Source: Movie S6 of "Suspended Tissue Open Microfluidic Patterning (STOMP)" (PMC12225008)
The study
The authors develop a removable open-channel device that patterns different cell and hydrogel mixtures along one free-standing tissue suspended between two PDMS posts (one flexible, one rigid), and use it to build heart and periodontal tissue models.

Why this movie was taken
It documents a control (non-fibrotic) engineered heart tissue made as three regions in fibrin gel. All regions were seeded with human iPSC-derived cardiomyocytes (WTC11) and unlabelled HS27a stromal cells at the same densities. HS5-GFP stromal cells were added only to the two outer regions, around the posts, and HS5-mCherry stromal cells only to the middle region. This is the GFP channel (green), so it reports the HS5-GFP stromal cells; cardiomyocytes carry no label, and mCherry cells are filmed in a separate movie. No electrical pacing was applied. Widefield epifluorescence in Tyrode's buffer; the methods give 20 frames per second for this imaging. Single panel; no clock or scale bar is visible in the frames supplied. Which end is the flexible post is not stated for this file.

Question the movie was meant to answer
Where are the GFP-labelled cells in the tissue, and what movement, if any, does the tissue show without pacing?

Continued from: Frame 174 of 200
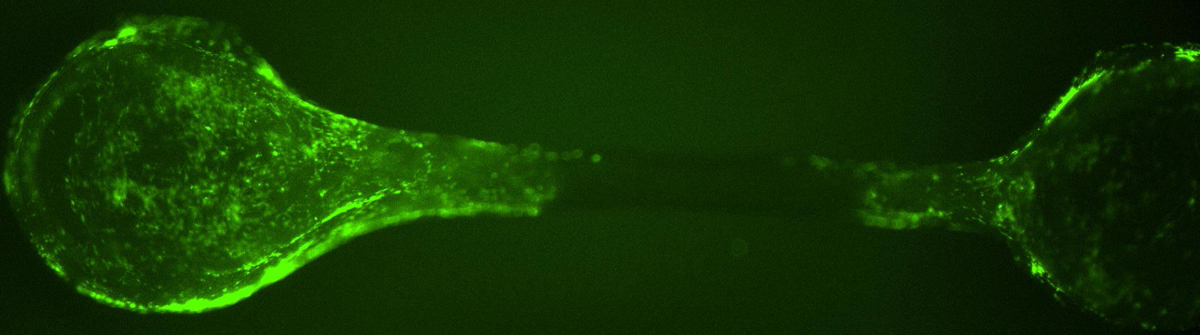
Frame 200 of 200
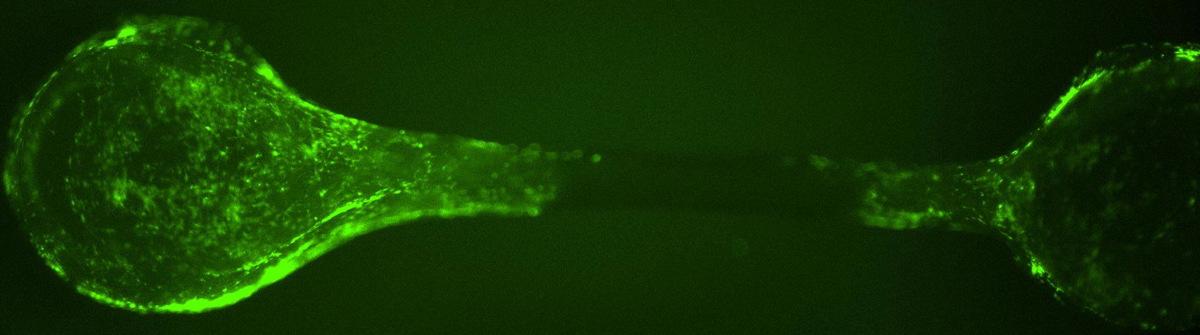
The cardiomyocytes fire a seventh spontaneous beat and return the tissue to rest. It begins locally: from about frame 176 to 180 the HS5-GFP cells around the fully visible post creep inward by about a tenth of a full beat's travel, while the far end of that arm and the arm near the other post are drawn slightly toward them. Cardiomyocytes in the arm beside the fully visible post are probably contracting alone, about 0.2 seconds or more before the rest. The free end then moves abruptly from frame 181, and the arm near the other post follows only from 182, peaking and relaxing slightly after the free end. That is the reverse of the second and third beats, so excitation probably now crosses the strip from the opposite side. The free end peaks at 186, is mostly back by 191 and near rest by 196.

The interval is about 1.4 seconds, so the shortening from 1.8 to 1.1 seconds does not continue. Seven onsets average roughly 41 beats per minute, with irregular timing but similar full contractions, which points to variable pacemaking rather than variable contraction.

The GFP cells rest in frame 200, so no eighth beat has begun. They remain in their two outer populations, moving only as passengers while unpaced cardiomyocytes repeatedly shorten the strip and probably bend the flexible post.

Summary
Cardiomyocytes contract this suspended fibrin strip, while HS5-GFP stromal cells in its outer regions act as passive motion markers. Over about 10 seconds (at 20 frames per second) the tissue makes seven unpaced beats, starting abruptly near frames 7, 30, 65, 101, 130, 152 and 181 (about 0.3, 1.5, 3.2, 5.0, 6.5, 7.6 and 9.0 seconds). The six intervals are about 1.2, 1.7, 1.8, 1.4, 1.1 and 1.4 seconds, averaging about 41 beats per minute.

In each beat, the end around the fully visible post moves toward the middle for 0.25–0.3 seconds, then returns, mostly within 0.7–0.8 seconds of onset. The other post hardly moves, so the moving end is probably on the flexible post. The arm beside that steadier post shortens toward it, moving about a third as far as the free end; it and the dark middle each shorten by about 4–5%. Cardiomyocytes probably depolarize spontaneously, release calcium and shorten; clearing calcium then lets the post recoil. The strip regains nearly the same resting length and GFP pattern.

The strip does not contract as one unit. The arm beside the fully visible post lets go last in the second and third beats, but contracts alone for about 0.2 seconds before the fifth and seventh and briefly before the sixth.

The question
The movie answers the question clearly for visible location and motion. HS5-GFP cells occupy both post regions and adjoining arms, leaving the middle nearly free of GFP, with a few cells along one margin (frames 1, 26 and 200). Without pacing, the tissue beats spontaneously seven times, mainly along its long axis; frames 7–20 and 101–129 and the kymograph show this best. GFP cells are carried with the tissue and show no visible migration over 10 seconds.

It answers the mechanism only partly. It does not show voltage, calcium, force or which post is flexible, and only hints at where beats start. Widefield imaging could miss dim or deep GFP cells in the middle.

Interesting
1. Beat timing varies from 1.1 to 1.8 seconds, yet peak travel differs by only about a tenth. This suggests variable pacemaking with fairly stable contraction. The pattern is clear, the cause uncertain. Longer recordings with voltage and calcium dyes, pacing and a pacemaker-current blocker such as ivabradine would test it.

2. The order of contraction along the strip changes between beats. In the second and third beats the arm near the steadier post leads by about 0.07 seconds and the arm beside the fully visible post holds on late (frames 42–50 and 76–80). In the seventh the order reverses, and before the fifth and seventh the latter arm pulls alone (frames 126–129 and 176–180), drawing the rest of the strip toward it. Confidence is high that the motion is local, because tissue on either side moves in opposite directions, and moderate that excitation starts in different places. The companion mCherry movie of this kind of tissue shows the middle drawn toward the same end before six of seven beats. One weakly coupled patch with its own pacemaking could explain both; non-cardiomyocytes coupled to cardiomyocytes can slow conduction and promote ectopic activity in other cultures (PMC5081362). Voltage mapping, pacing from each end and connexin-43 staining of that arm would test it. A fixed difference in stiffness or anchoring would not by itself change from beat to beat.

3. HS5-GFP cells form dense bands and aligned streaks along the margins around the posts (frames 1 and 200). Edge tension may align and concentrate them, but the thick rim also adds signal. Confidence is moderate for alignment, low for enrichment. Confocal stacks, collagen and actin staining, and imaging during compaction with or without a myosin inhibitor would help.

